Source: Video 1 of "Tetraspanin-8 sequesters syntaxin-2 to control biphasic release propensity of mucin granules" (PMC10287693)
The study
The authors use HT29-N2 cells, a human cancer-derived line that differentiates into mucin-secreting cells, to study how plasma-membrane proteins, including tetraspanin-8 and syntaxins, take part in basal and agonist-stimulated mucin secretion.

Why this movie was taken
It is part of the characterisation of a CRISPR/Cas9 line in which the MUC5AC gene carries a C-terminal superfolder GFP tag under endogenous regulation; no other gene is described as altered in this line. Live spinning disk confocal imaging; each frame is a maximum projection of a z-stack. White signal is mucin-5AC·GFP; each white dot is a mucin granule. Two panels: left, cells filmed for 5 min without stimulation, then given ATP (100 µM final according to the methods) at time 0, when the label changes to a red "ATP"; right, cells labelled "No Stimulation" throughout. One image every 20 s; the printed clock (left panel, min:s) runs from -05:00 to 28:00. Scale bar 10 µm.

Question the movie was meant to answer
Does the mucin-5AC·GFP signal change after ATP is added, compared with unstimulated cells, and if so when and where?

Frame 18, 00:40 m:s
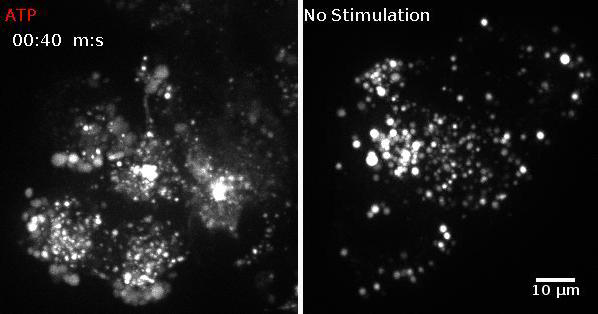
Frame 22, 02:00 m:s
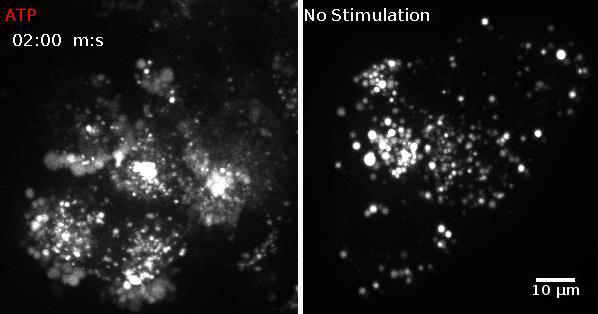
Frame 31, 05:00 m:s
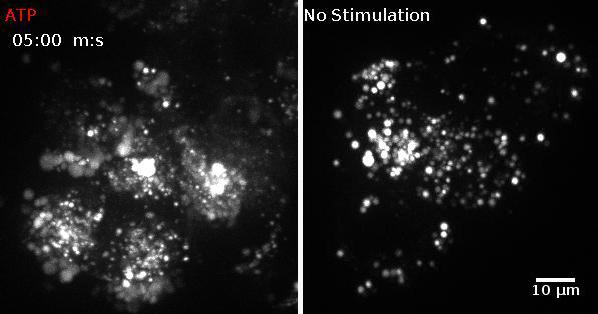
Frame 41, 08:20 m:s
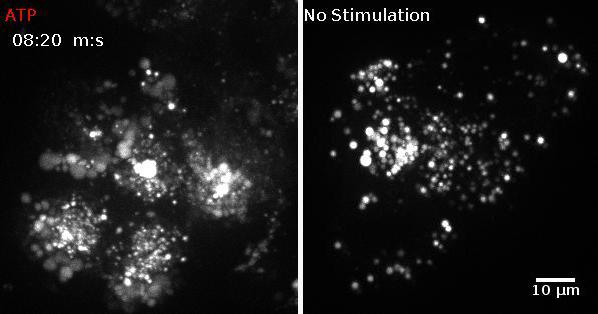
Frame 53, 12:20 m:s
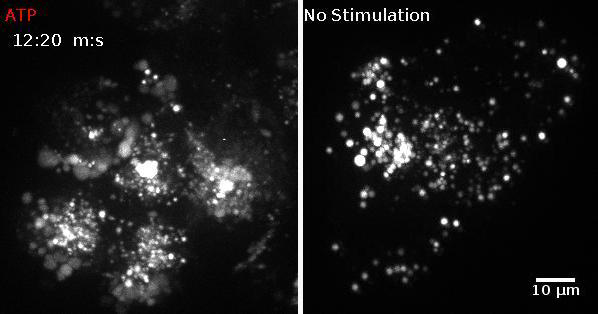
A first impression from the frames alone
Hazy cell gains an intense internal patch in one interval, which slowly becomes a grape-like group of soft bodies. Seen: at 00:20 the cell shows haze with only a few bright dots. At 00:40 a saturated patch appears inside its outline, gains a second lobe by 02:20, and from about 08:00-09:00 shows many rounded bodies around a shrinking core. Rounded bodies at its lower margin become more distinct over the same minutes. Inference: this differs in place and time course from the marginal burst. It may be acid-quenched mucin unmasked by neutralisation, release into an enclosed lumen, or compound fusion of stacked granules followed by swelling. It could also mean that this cell holds a store invisible at rest.

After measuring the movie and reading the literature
ATP lights up hidden mucin inside some cells
Within 40 seconds of ATP, one dim mucin-making cell gained a bright patch several micrometres wide within its outline, and similar patches appeared in related movies; the likeliest but untested cause is granules fusing and their acid-dimmed GFP tag brightening.

No pH, membrane or depth marker was used in this movie, so the cause below is inferred; the event itself is measured.

Mucin granules are acidic and packed. When one opens to the outside its contents neutralise and swell, so a GFP tag should brighten briefly while the mucin spreads. Most cells here fit that: after ATP, soft grey bodies appear beside their granules. One hazy cell does something stronger.

Seen. At 00:20 it holds haze and a few bright granules. By 00:40 it has a saturated patch within its outline; bright pixels rise from 91 to 361 and reach 600 by 02:20. It then breaks slowly into rounded bodies, with a modest rise in large bodies from 5-6 to 9-10. A fixed rule finds 1 such large event in the ATP panel, 0 in the unstimulated panel and 0 in 13 null windows per panel. There is no shift at the event. Contrary to the reader, it starts with the marginal burst, and a lower body is present at once.

It repeats in part. Video 3 has 2 large events in knockout cells and 0 in wild type; the Video 2 side view has 3 in knockout, all inside the cell layer, and 0 in wild type. These two videos may show the same events, and one field each allows no genotype claim.

Inferred. Swelling dilutes, yet the footprint rose from about 40% of display to saturation. Visible neighbours could not supply it: only 20-28 bright pixels lay around it before ATP, against about 270 gained. Granule counts do not help, because they also fail to fall in a cell that plainly releases. So dim material probably became bright, as EGFP does by 2-3 fold when neutralised, in a confined space: fused granules, a lumen or a cleft. Material from outside the imaged depth, or a hidden over-bright granule swelling, remains possible.

The paper plots lost spots and apical release; I found no mention of internal brightening. The authors told reviewers that secreted mucin was much dimmer than granules and that they saturated the display. Methods volumes imply 10 mM ATP, not 100 uM.

GFP unmasking at fusion and compound release in goblet cells are known. What is left is a large, lasting mucin example in one cell of this movie with likely counterparts in knockout cells: a modest caution for GFP-based counting. Ammonium chloride before ATP and raw stacks with a membrane dye would settle it.

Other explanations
Release into an enclosed lumen or a cleft between cells, without fusion of granules with each other: 28%. It may also use dequenching and cannot be separated from the best explanation without a membrane marker; the confined, lasting body in Video 3 KO fits it.
Bright granules gathering or entering from outside the imaged depth: 13%. For: the cell edge retracts from y 236 to 226 by a check, the depth range is not stated, and saturation hides a granule already at the site. Against: supply count in the main movie and no shift at 17->18.
Loose mucin landing from a neighbour: 3%. No incoming object is seen; 3 of 3 KO side-view events are inside the layer, but depth in the main movie is unknown.
Damage or chemical effect of the ATP addition: 1%. Methods volumes (0.2 ml of 100 mM into 1.8 ml) work out at 10 mM, not 100 uM (possibly a typing error). Acid would dim GFP.
The reader's claim of a different time course came out against: patch and marginal bodies start in the same interval, and several marginal bodies also persist. Place and brightness differ.

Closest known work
Nearest: PMC4474633 (opened, passages). EGFP in acidic granules is dim, brightens 2-3 fold on neutralisation and flashes at fusion. Same optical principle; it concerns single small peptide granules. Left as new: a mucin patch of about 24-39 um2 in 1 cell here, lasting many minutes, plus similar KO events.
PMC12866826 (opened, passages): compound exocytosis of colonic goblet cells on carbachol, linked to bicarbonate and pH; same class of release, mucin-2 tissue, no such live patch in passages read.
PMC8717947 (opened, passages): compound fusion of Weibel-Palade bodies; related polymer, endothelial cell.
PMC3776272 (opened, passages): compound exocytosis not well described in airway secretory cells.
PMC3667631 (opened, passages): MUC5AC secretion to ATP in the same cell line, up to 1000-fold expansion; no such patch in passages read.
PMC11795275 (abstract only): a GFP probe for compound exocytosis in beta cells.

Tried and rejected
Focus jump or shift at the event; display rescaling; supply from visible neighbours in the main movie. Ring granule counts were first used as evidence against inflow, but their positive control fails in two releasing regions and works in two, so they now carry little weight. Single-interval gain was too sensitive to movement and was replaced by sustained gain and an event rule with nulls. A genotype effect is suggested by the counts but not claimed: one field each. First script failed on an import.

